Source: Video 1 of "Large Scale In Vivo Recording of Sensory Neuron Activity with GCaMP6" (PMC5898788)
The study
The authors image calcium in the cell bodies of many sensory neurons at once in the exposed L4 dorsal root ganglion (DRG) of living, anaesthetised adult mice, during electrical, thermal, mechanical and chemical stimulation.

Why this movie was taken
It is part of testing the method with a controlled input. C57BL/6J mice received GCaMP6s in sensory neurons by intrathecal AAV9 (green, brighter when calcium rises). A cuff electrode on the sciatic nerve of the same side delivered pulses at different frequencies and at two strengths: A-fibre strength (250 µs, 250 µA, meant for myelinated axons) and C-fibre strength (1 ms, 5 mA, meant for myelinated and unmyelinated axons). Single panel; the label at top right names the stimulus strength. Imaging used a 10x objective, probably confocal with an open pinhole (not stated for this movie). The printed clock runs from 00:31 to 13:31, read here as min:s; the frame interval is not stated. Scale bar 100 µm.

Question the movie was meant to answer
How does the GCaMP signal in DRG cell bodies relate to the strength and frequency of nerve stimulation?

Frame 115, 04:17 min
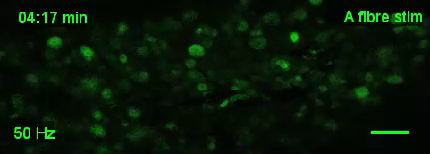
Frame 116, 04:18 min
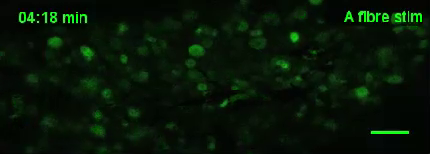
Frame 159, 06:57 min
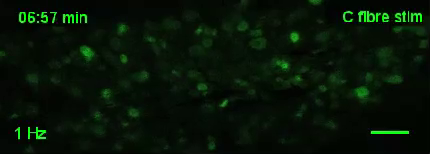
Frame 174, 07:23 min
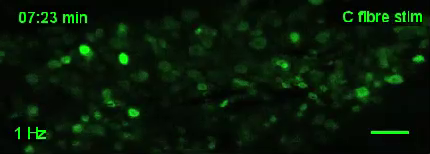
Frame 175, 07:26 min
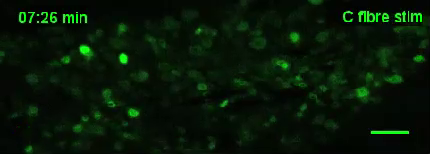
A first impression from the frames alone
A small, probably high-threshold neuron loads slowly beside a heavily driven large neuron at A-fibre strength and stays raised for about three minutes. Seen: this soma is barely visible at 03:46-03:47, clearly bright by 04:05, and does not fall with its large neighbour at 04:17-04:21. It is still raised at 05:13 and 06:52-06:57. It brightens with the small C-fibre-strength responders at 2, 5 and 20 Hz, so it behaves like their class, yet it loaded during an A-fibre-strength train. It is nearly gone by 07:45-08:00, shortly after the 1 Hz C-fibre-strength train. Established: DRG somata can excite neighbours through extracellular potassium or ATP and through coupling via satellite glia. Inference: the large neuron may have excited it indirectly and triggered a self-sustaining discharge or calcium plateau, which the later C-fibre train may have ended. Direct recruitment of an Aδ axon, slow calcium clearance, reversible injury or focal drift are alternatives.

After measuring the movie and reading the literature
Small nerve cell stays lit after stimulation ends
One small spot, probably a single sensory neuron, brightened slowly during a rapid stimulus meant for large nerve fibres and stayed bright for about a minute after it ended, but nothing shows that the large bright cell beside it was the cause.

What could not be tested comes first: no spikes were recorded, the 50 Hz A-strength train was given once, and no blocker or graded current was used. One test went partly against a simple reading: the lasting spot is wider than the C-strength response in the same place (sigma 3.4 against 2.4 to 2.6 px), so two overlapping cells remain possible at about 25-30%.

The observation itself stands, for one spot. It was dim when its large neighbour jumped to near saturation, then loaded over about 8 s from 29 to 110 grey levels. When the train ended it lost about 40% of that rise, then held for 54 s with a slightly positive slope. The clock then skips 84 s. On return the signal had roughly halved but was still twice its start. Drift, scattered light, saturation and compression do not explain the plateau. It is 1 of 98 C-class maxima to persist and 1 of 98 to gain late in the train.

The cell looks high-threshold: little at 5 Hz A, weak at 20 Hz A, strong at 2 and 5 Hz C. If it is one cell, passive calcium removal is unlikely, because after 1, 2 and 5 Hz C trains it crosses the same level in 7-10 s. Continuing firing or calcium entry is then the better inference, about 60% overall. Slow tails are not unknown here: 3 of 76 C responders kept over half their signal about 32 s after 5 Hz C, though none did about 28 s after 2 Hz C.

The neighbour as trigger is unsupported. None of the 10 other C-class maxima equally close to strongly driven A tissue persisted, and near and far cells did not differ. Ten cells cannot exclude one special pair. Recruitment along its own axon is simpler but also untested. The idea that the 1 Hz C train ended the activity fails, since most of the fall came before it.

Figure 3 stops at 20 Hz A; its example C traces are flat there, although some C-labelled points rise modestly. No after-signal is reported in the passages read. Ganglionic cross-excitation is known; young Balb/c mice showed no dye coupling in 148 neurons, and naïve satellite glia showed no discernible link to stimulation at lower rates. I score it a single example of a known kind.

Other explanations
1. Two overlapping cells: a late, persistent A-strength responder and a C-class neuron. For: wider plateau spot and a 0.56 px shift from 2 Hz C. Against: match of centre to 1 Hz C and footprint correlation 0.91. 25-30%.

2. Cross-excitation from L. For: S is within 9 px of the strongly driven mask and starts at about the same time but rises slowly. Against: 0 of the 10 other C-class maxima within 12 px of strong A tissue persisted; near and far cells do not differ in late response (p=0.21) or after-signal (p=0.30). Being within 12 px has about an 11 in 98 chance. These p values rest on 10 near cells and cannot exclude one special pair. 10-15%.

3. Passive slow clearance or mitochondrial plateau. Against: matched-level clearance of 7-10 s in the same spot. For: other C-class cells clear slowly after saturating loads (N half-time 59 s, C2 30 s, C3 34 s after 5 Hz C). About 12%.

4. Scattered light from L. Against: no change at f96, and S outlasts L. At most about 15 units early in the train, none of the plateau. Under 3%.

5. Drift or codec hold. Against: checks. Under 3%.

6. Chance spontaneous switch-on. The paper gives 79 of 1616 fluctuating cells. Against: onset and partial fall are locked to the train. About 8%.

7. The 1 Hz C train ended the activity. Not supported: most of the fall lies in the unseen gap before it.

8. Reversible injury. Against: graded later responses at 1-20 Hz C. About 3%.

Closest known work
Nearest opened: PMC4549732 (keyword passages), on cross-excitation in sensory ganglia, treated as chemically mediated, tested with botulinum toxin. Same: ganglion cross-talk. Differs: neuropathic rats and behaviour; no single-cell calcium after-signal in what I read. Its reference list names Amir & Devor 1999, "Functional cross-excitation between afferent A- and C-neurons in dorsal root ganglia"; that original was not opened and may cover much of this.

PMC11024818 (keyword passages): naïve mice, satellite-glia calcium showed no discernible link to sciatic stimulation; 5 Hz or single pulses only.

PMC9330736 (keyword passages): carbenoxolone on the ganglion reduced neurons activated by high-intensity stimulation. Differs: no A-strength train.

PMC9916822 (keyword passages): 0 of 148 neurons dye-coupled in 3-month mice, 3-23% in 8-24 months; strain there was Balb/c. Against gap-junction coupling if this mouse was young.

PMC5017920 (Kim 2016, coupled activation): not in the open collection.

Left as possibly new: one in-vivo example of a C-class-located signal outlasting an A-strength train by about a minute.

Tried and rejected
Codec freeze: rejected. Drift: rejected. Bleed-through: rejected for the plateau. Soma adjacency: 0 of 10 others, no near/far difference. Single-cell footprint: mixed, width goes against it. Delayed loading as unique: among 50 Hz A responders (111,57), (264,42), (89,53) and (29,77) also load late, but within the C-class set only S gains more than 5 units (1 of 98). Withdrawn from my first version: use of (89,53) as a delayed C-class cell far from strong A tissue; its rise is noisy, was not picked up by the second measure, and it lies 19-31 px from strong A tissue depending on threshold. C-responsive spots (314,52) and (306,57), 29-38 px away, did respond at once to 50 Hz A. Side observation, one cell: bright (295,37) fell from about 205 to about 150 after the train and stayed lower.

